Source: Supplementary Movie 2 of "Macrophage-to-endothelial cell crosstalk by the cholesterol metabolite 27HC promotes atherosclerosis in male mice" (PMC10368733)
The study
The authors work with male mice prone to high cholesterol and atherosclerosis (apoE-/- background). They ask how the enzyme cyp27a1 in macrophages, which converts cholesterol to 27-hydroxycholesterol (27HC), affects the vessel wall and atherosclerosis, using mice that lack the enzyme in macrophages, or other genes in endothelial cells.

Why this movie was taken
It shows the macrophage-deleted genotype (cyp27a1 ΔMAC, floxed cyp27a1 with LysM-Cre, on apoE-/- background); a separate movie shows the floxed control (cyp27a1 fl/fl). It is intravital microscopy of the mesenteric microcirculation in a live, anaesthetised 4-week-old male, with the mesentery exposed on a clear dish. Leukocytes were labelled by injecting the dye rhodamine-6G; the fluorescence is displayed in green. Single panel, digital camera, 400x magnification. No clock or scale bar is seen in the frames supplied, and the frame interval and playback speed are not stated.

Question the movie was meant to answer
How do labelled leukocytes move along and interact with the vessel wall when macrophages lack cyp27a1, and at what velocity, compared with the control?

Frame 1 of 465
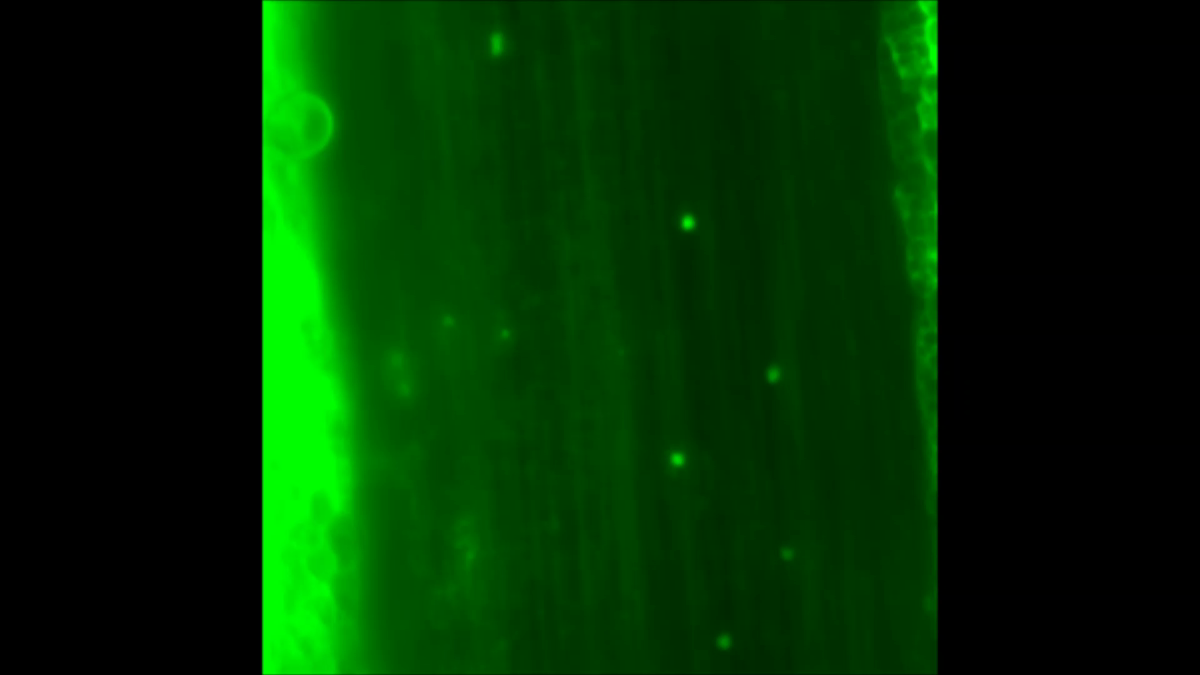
A broad mesenteric vessel, more than thirty leukocyte diameters across and probably a large venule or small vein, carries blood between two strips of labelled perivascular tissue, where a round, ring-outlined cell looks like an adipocyte. Rhodamine-6G accumulates in active mitochondria, so it marks leukocytes (and platelets, more weakly), while erythrocytes, which lack mitochondria, stay dark and fill most of the lumen.

In venules generally, leukocytes are pushed toward the wall, where endothelial P- and E-selectin form brief bonds with their ligands. Bonds breaking behind and forming ahead let the cell roll far slower than the blood; chemokine-activated integrins can then hold it on ICAM-1 or VCAM-1. In earlier work, 27HC raised endothelial adhesiveness through estrogen receptor α, and 27HC injections worsened atherosclerosis in male hyperlipidemic mice through pro-inflammatory processes (PMC7497011). Removing cyp27a1 from macrophages should cut this local supply, so the test is whether leukocytes engage the wall less and travel faster than in controls.

At this moment leukocytes are sparse: about six compact, well-separated cells, plus several fainter, blurred ones probably at other depths. Their mostly round outlines suggest they moved little during the exposure, as expected of rolling or attached cells, whereas faint streaks along the vessel axis probably come from faster-flowing blood. No leukocyte clusters line the wall, but one frame cannot separate rolling from firm adhesion or give velocity.

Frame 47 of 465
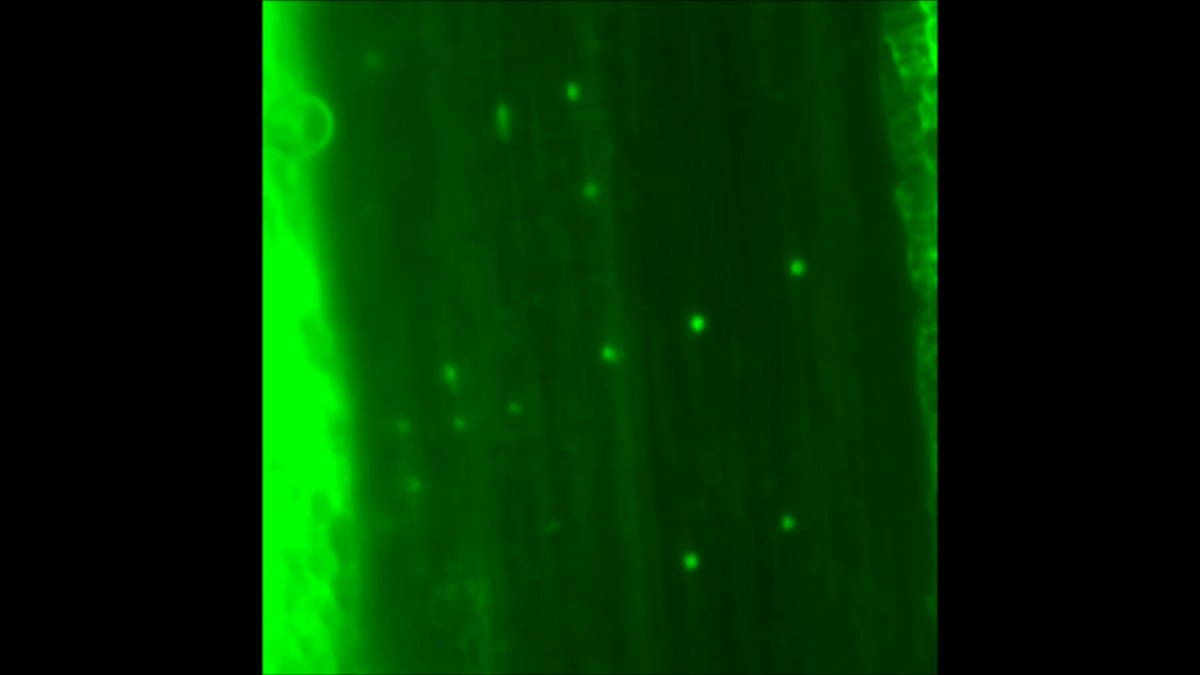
The leukocytes are rolling, not standing still: every cell that can be followed has moved the same way along the vessel, by roughly three to seven of its own diameters, so none of them is firmly adherent. Over the first few images most cells move fast and then slow together, so blood flow contributes to their pace. After that each travels unevenly and on its own schedule. One mid-lumen cell makes an early leap of about two diameters and then brakes to a creep, while another creeps for a long time and then lurches forward, its outline stretching as it speeds up. For these separate changes, the few selectin bonds holding each cell probably break and re-form at random. Cells rolling mid-width are probably on the near or far wall, seen face-on.

The endothelium also catches cells from the blood. At least four leukocytes appear inside the view from one recorded image to the next and then roll on, two of them along one central lane; a third joins that lane from upstream as a streak and rounds up. Two cells have gone downstream, one vanishing short of the edge, perhaps released into the stream. Capture therefore persists without macrophage cyp27a1; whether rolling is faster or rarer requires the control and a time scale.

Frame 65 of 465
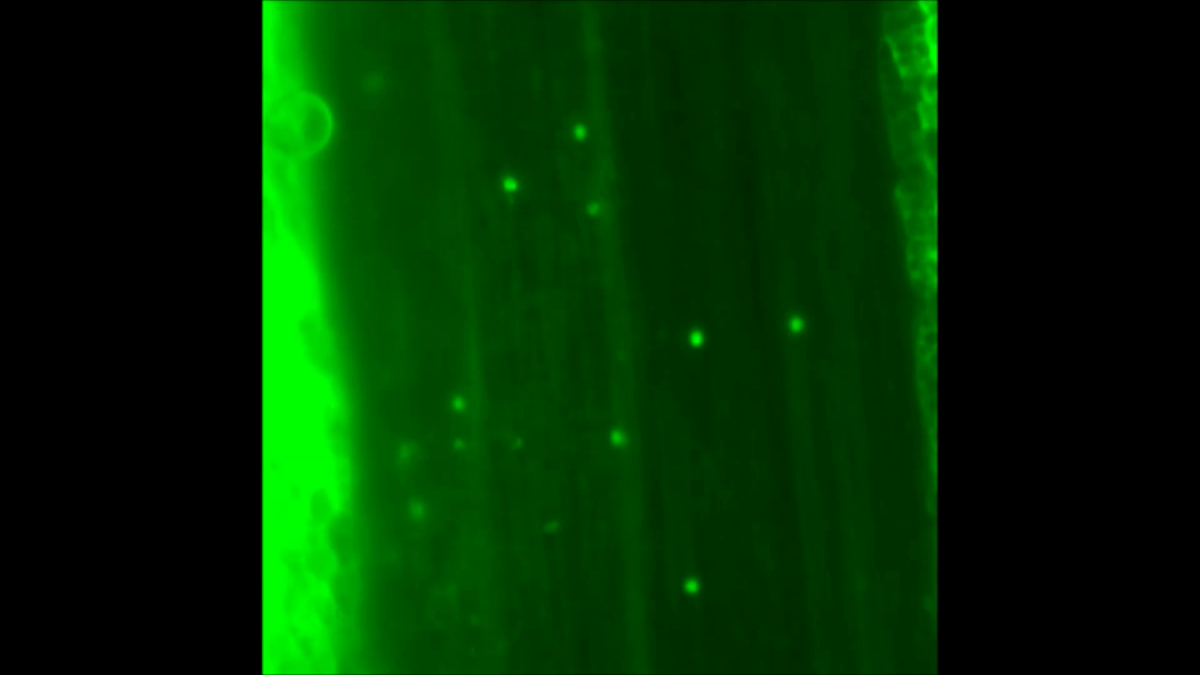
The wall is still slowing leukocytes without stopping most of them, and now a bond-limited lurch is visible. One cell in the central lane creeps, surges about three diameters, blurring lengthwise as it goes, then slows again, while one behind it in the same lane advances only about one diameter. The stretched cell seen earlier has braked into a steady creep. Such shared-lane differences argue that selectin bonds, more than local flow speed, set each cell's pace: losing a few bonds probably releases a surge, and new ones catch it.

One downstream cell speeds up, fades and vanishes before reaching the edge of the view, probably detaching into the blood, though leaving the focal plane would look similar. No new cell clearly joins, too brief a gap to suggest reduced capture.

My earlier claim that nothing was arrested needs a caveat: one faint, elongated object stays put throughout, perhaps an adherent leukocyte or platelet clump, or a resident perivascular cell.

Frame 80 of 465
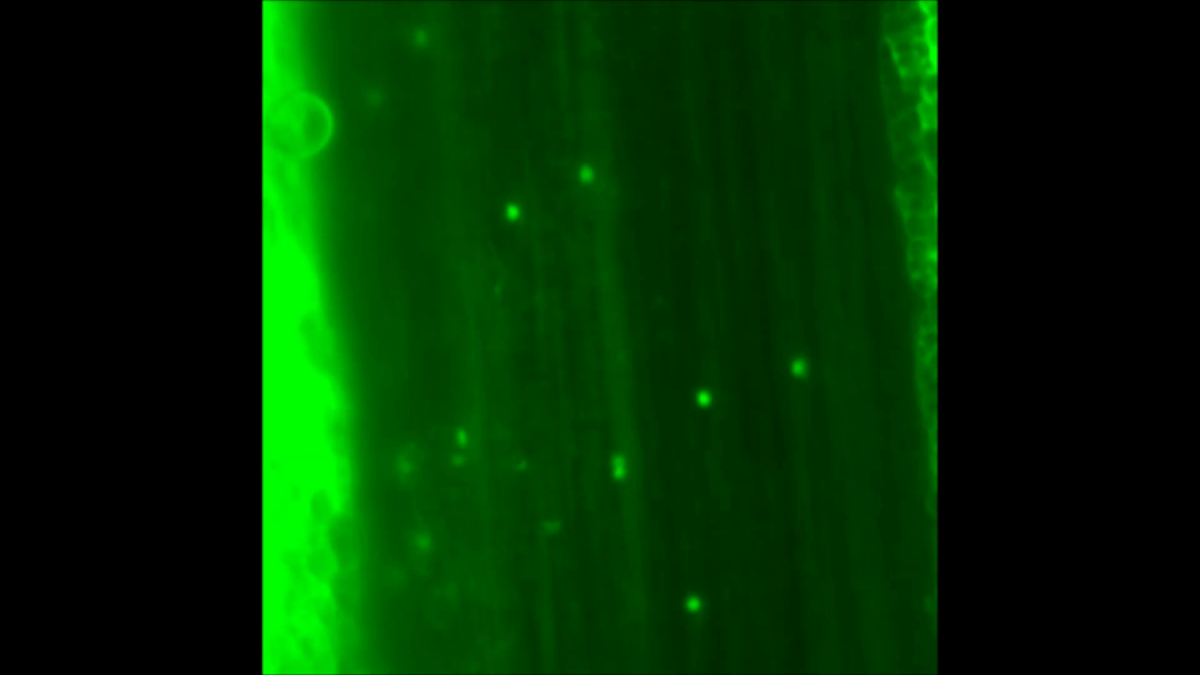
Leukocytes keep rolling under a balance of bond loss and capture, and one cell now shows both halves of it. A mid-lumen leukocyte creeps, then abruptly lurches, smearing lengthwise as it covers nearly two diameters, before rounding up and slowing again. Its neighbour at the same level holds a steadier pace, so a pulse of flow is a poor explanation; more likely a cluster of selectin bonds failed together and new ones braked the cell. Most others advance about one to two and a half diameters.

In the central lane, one rolling leukocyte fades and disappears, probably released into the stream. Soon after, a second body appears directly behind a leukocyte farther downstream, which has kept its usual pace. This could be the released cell recaptured, or another cell passing at a different depth. A new leukocyte also enters from upstream, so recruitment continues.

The faint elongated object remains fixed, strengthening the case that it is adherent or resident.

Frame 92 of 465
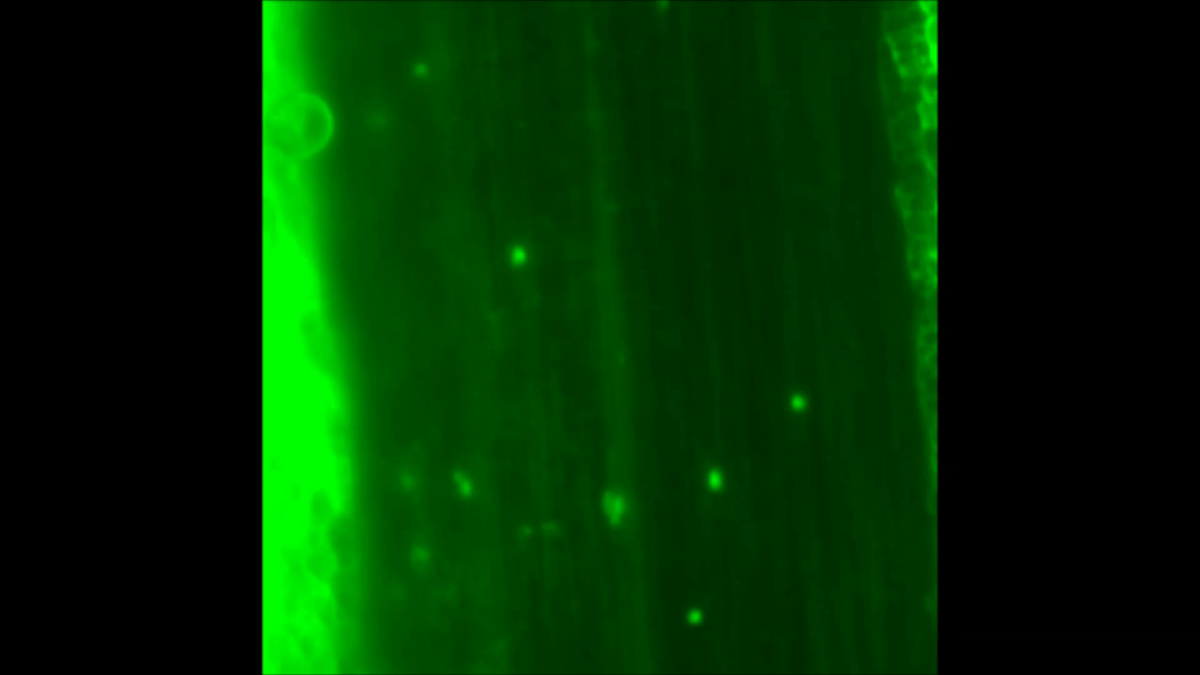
The vessel wall is still setting each leukocyte's pace separately. One leukocyte creeps, jumps about three diameters and then resumes slow rolling. A single exposure catches both stopping points as two spots joined by a thin trail, though only one cell is there before and after. That crisp release and braking suggests that a few load-bearing selectin bonds failed and new ones formed downstream. A mid-lumen neighbour makes a smaller lurch, while the most downstream leukocyte creeps less than one diameter.

The two bodies seen earlier in the central lane travel together, and the rear one swings alongside the front one, making side-by-side contact more likely than a chance overlap. Upstream in the same lane another leukocyte stretches, fades and disappears, and soon afterwards a third body joins the two, about eighteen diameters downstream. The lane and order fit release into the blood and recapture beside cells already rolling there, although a different cell could have been caught.

In a second pair, the brighter cell moves from behind to ahead of the dimmer one, as a tumbling doublet or one roller passing another would. A new leukocyte enters upstream. The fixed object stays put as a small faint body draws alongside.

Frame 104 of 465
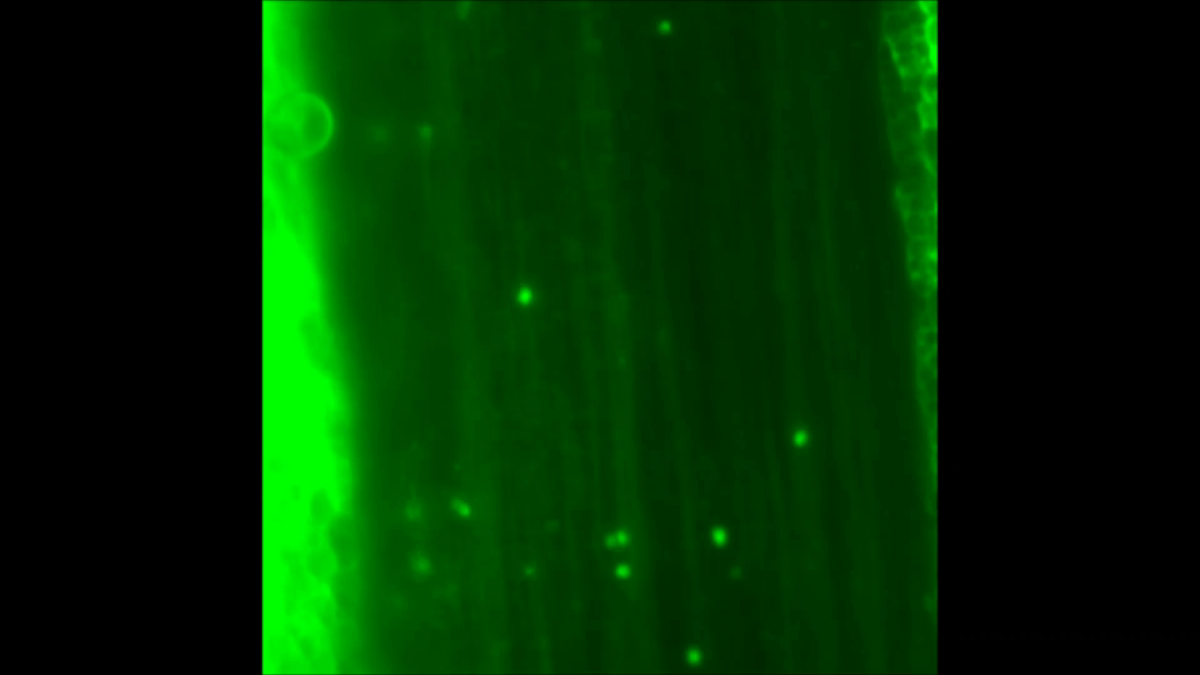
Bonds to the wall are still failing and re-forming cell by cell, and the three-cell cluster in the central lane has now partly come apart. One member slides ahead as a faint smear, rounds up about two diameters downstream and resumes creeping, while two stay side by side and move together. The leader was probably released and recaptured within a short distance. The other two creep on in contact, favouring a true doublet over one cell passing another.

Two leukocytes downstream accelerate together, one smearing lengthwise, yet a lateral neighbour and the central pair do not, so a general flow surge remains unlikely. The mid-lumen leukocyte briefly shows a faint trail reaching beyond its next position, so the trail probably belongs to something streaming past, not to its own lurch.

The small body has passed the fixed object without stopping. Another leukocyte enters upstream and none arrests, so capture still leads to rolling here.

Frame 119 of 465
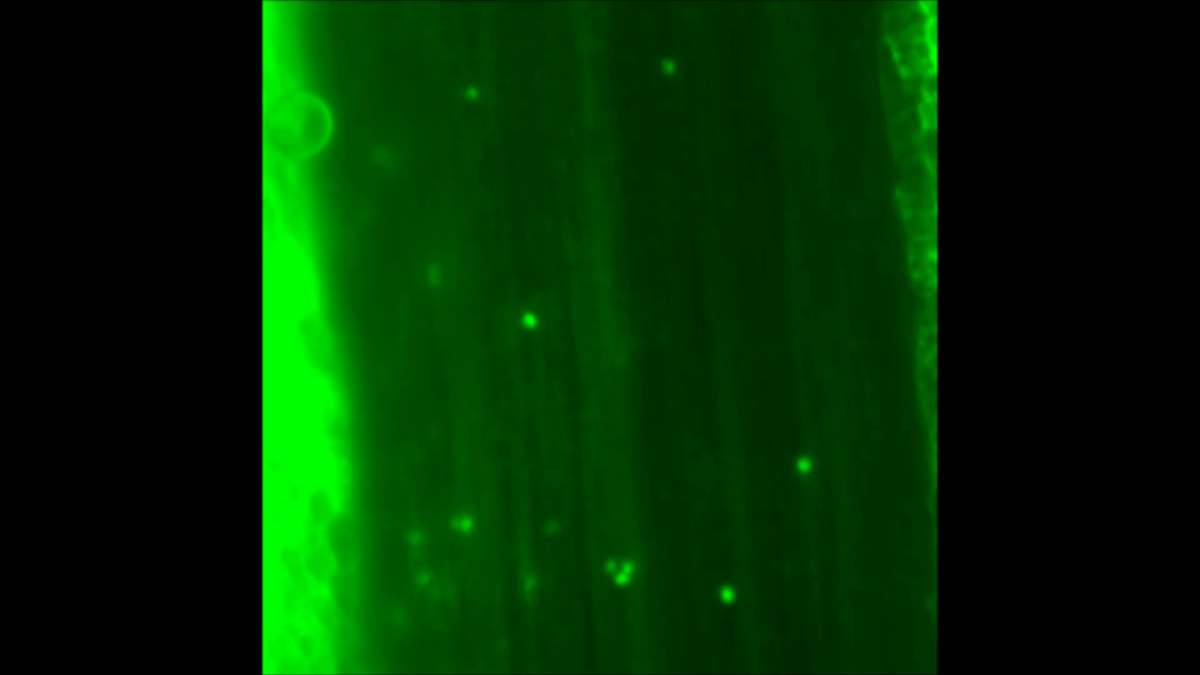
The slow spots on the wall now regroup rolling leukocytes. In the central lane, the leader that broke away has almost stalled, advancing about half a diameter, so the two cells behind catch up and the three form a tight triad. A gap opens between the rear two as they approach, suggesting that each rolls on its own bonds rather than as a firmly joined doublet. The crowding may reflect a selectin-rich patch, or leukocyte-to-leukocyte contacts through L-selectin and PSGL-1, known from other work; the frames cannot distinguish these.

Elsewhere, a newly entered leukocyte darts about three diameters as a faint smear and then brakes to steady rolling. A dimmer one nearby surges roughly eight diameters in all, fastest at first. Beside the triad, another leukocyte accelerates progressively and stretches while the triad creeps, again pointing to local bond loss. The most downstream roller leaves the view. The fixed object remains in place, and no tracked roller fully arrests.

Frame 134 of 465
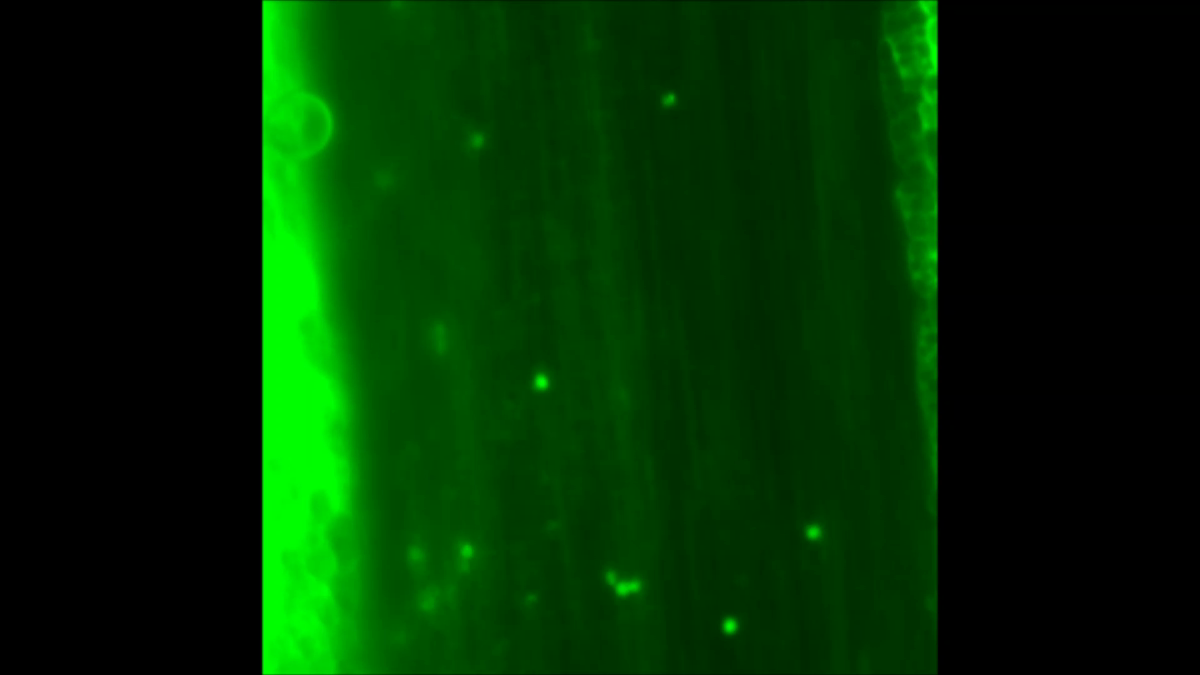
The triad in the central lane holds together as the slowest-moving group. Its three cells advance only about half to one diameter, while most other rollers cover two to four and only a few dim ones near the bright tissue edge are nearly as slow, at about one. The group still rearranges: its right rear member swings forward alongside the leader, so the cells pivot around one another rather than moving as a rigid clump. Crowding may itself help keep them slow, by sheltering the cells from shear or adding cell-to-cell bonds; a selectin-rich patch remains possible. The other pair also turns, from side by side to in line, as it advances.

The surges are again staggered. The leukocyte nearest the far tissue edge surges first, stretching and then braking gradually; the mid-lumen cell lurches only later, smearing over about three diameters before rounding up. Two other rollers keep an even pace throughout, which further supports local bond failure over a flow pulse. A faint new cell appears upstream, one dim body stays fixed, and no roller newly arrests.

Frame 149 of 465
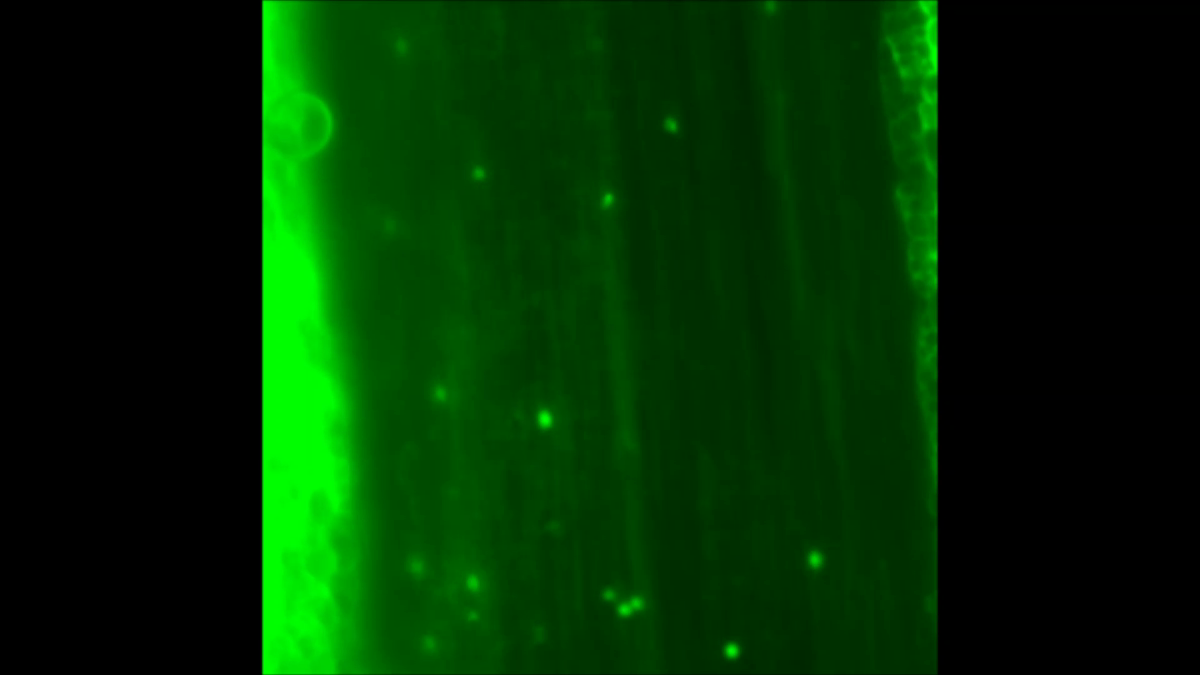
A leukocyte now appears to be captured within the view: in the central lane, well downstream of the entry edge, a faint spot appears under a thin streak where no roller was, then brightens and creeps about half a diameter. A cell streaming in the blood was probably tethered there by a selectin, although a move into focus would look similar. Upstream, another leukocyte enters as a streak and becomes compact, so recruitment continues.

Most rollers, the triad included, start slowly and then speed up together, by slightly in some and about twofold in others. This tempers my earlier view: a modest rise in flow probably adds to local bond loss. The leukocyte near the far tissue edge, which surged in the last stretch, now makes no dart; it creeps and quickens gradually with the rest. Two dim rollers beside the bright tissue edge do lurch, each on its own timing.

The triad loosens, its left rear member falling slightly behind, and the other pair opens a clear gap as its leader pulls ahead. These contacts are therefore reversible, and the pair was not a firm doublet. The dim fixed body stays put, and no roller arrests.

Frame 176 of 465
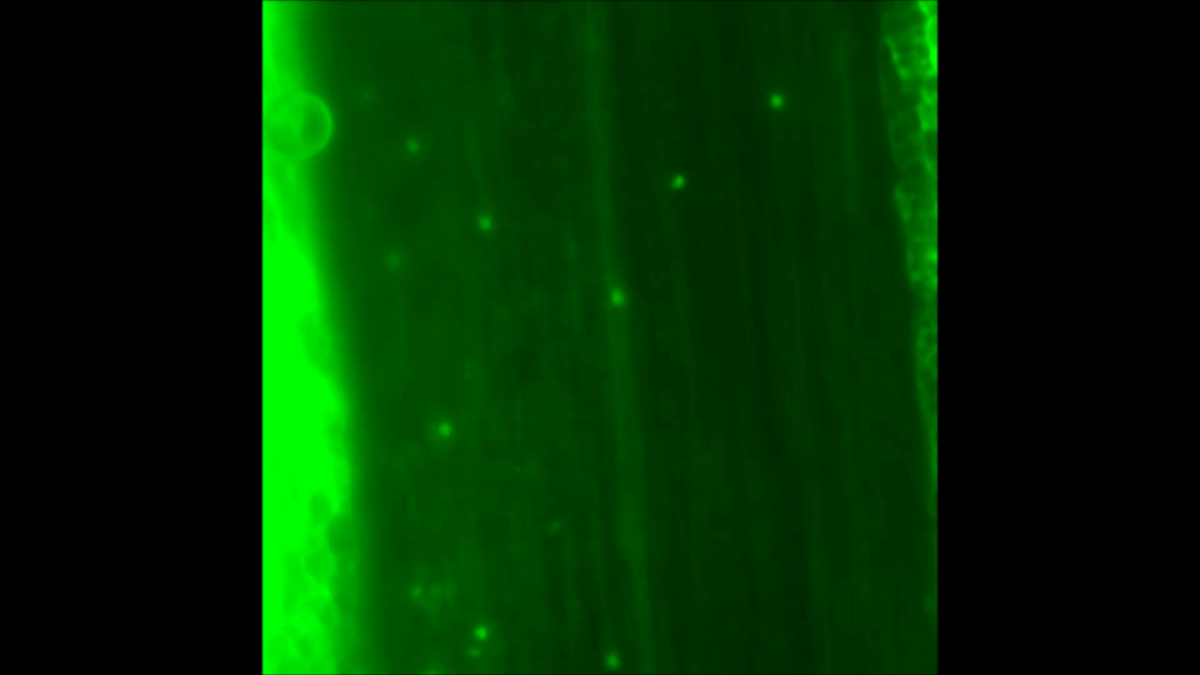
The wall is losing more rolling leukocytes than it gains in this stretch, as bonds fail outright in some cells and others roll out of view. The brightest mid-lumen roller stretches along the flow and then vanishes well before the downstream edge. The leukocyte nearest the far tissue edge also dims and disappears short of that edge, so both were probably released into the blood, although loss of focus could mimic this.

The triad breaks up too: its front two cells surge and leave the view together, while the rear member keeps rolling behind. Crowding therefore held them only temporarily. In the central lane upstream, the leukocyte apparently captured in the last stretch creeps, lurches about two diameters as a faint smear, then rounds up but stays faster than before. That new tether has thus matured into sustained rolling, not into arrest or immediate loss. Its neighbours quicken only slightly, consistent with bond loss plus a small rise in flow.

Recruitment continues, with one entrant streaking and then braking. The dim body remains fixed, and faint, nearly stationary spots appear beside a slow roller, perhaps platelets.

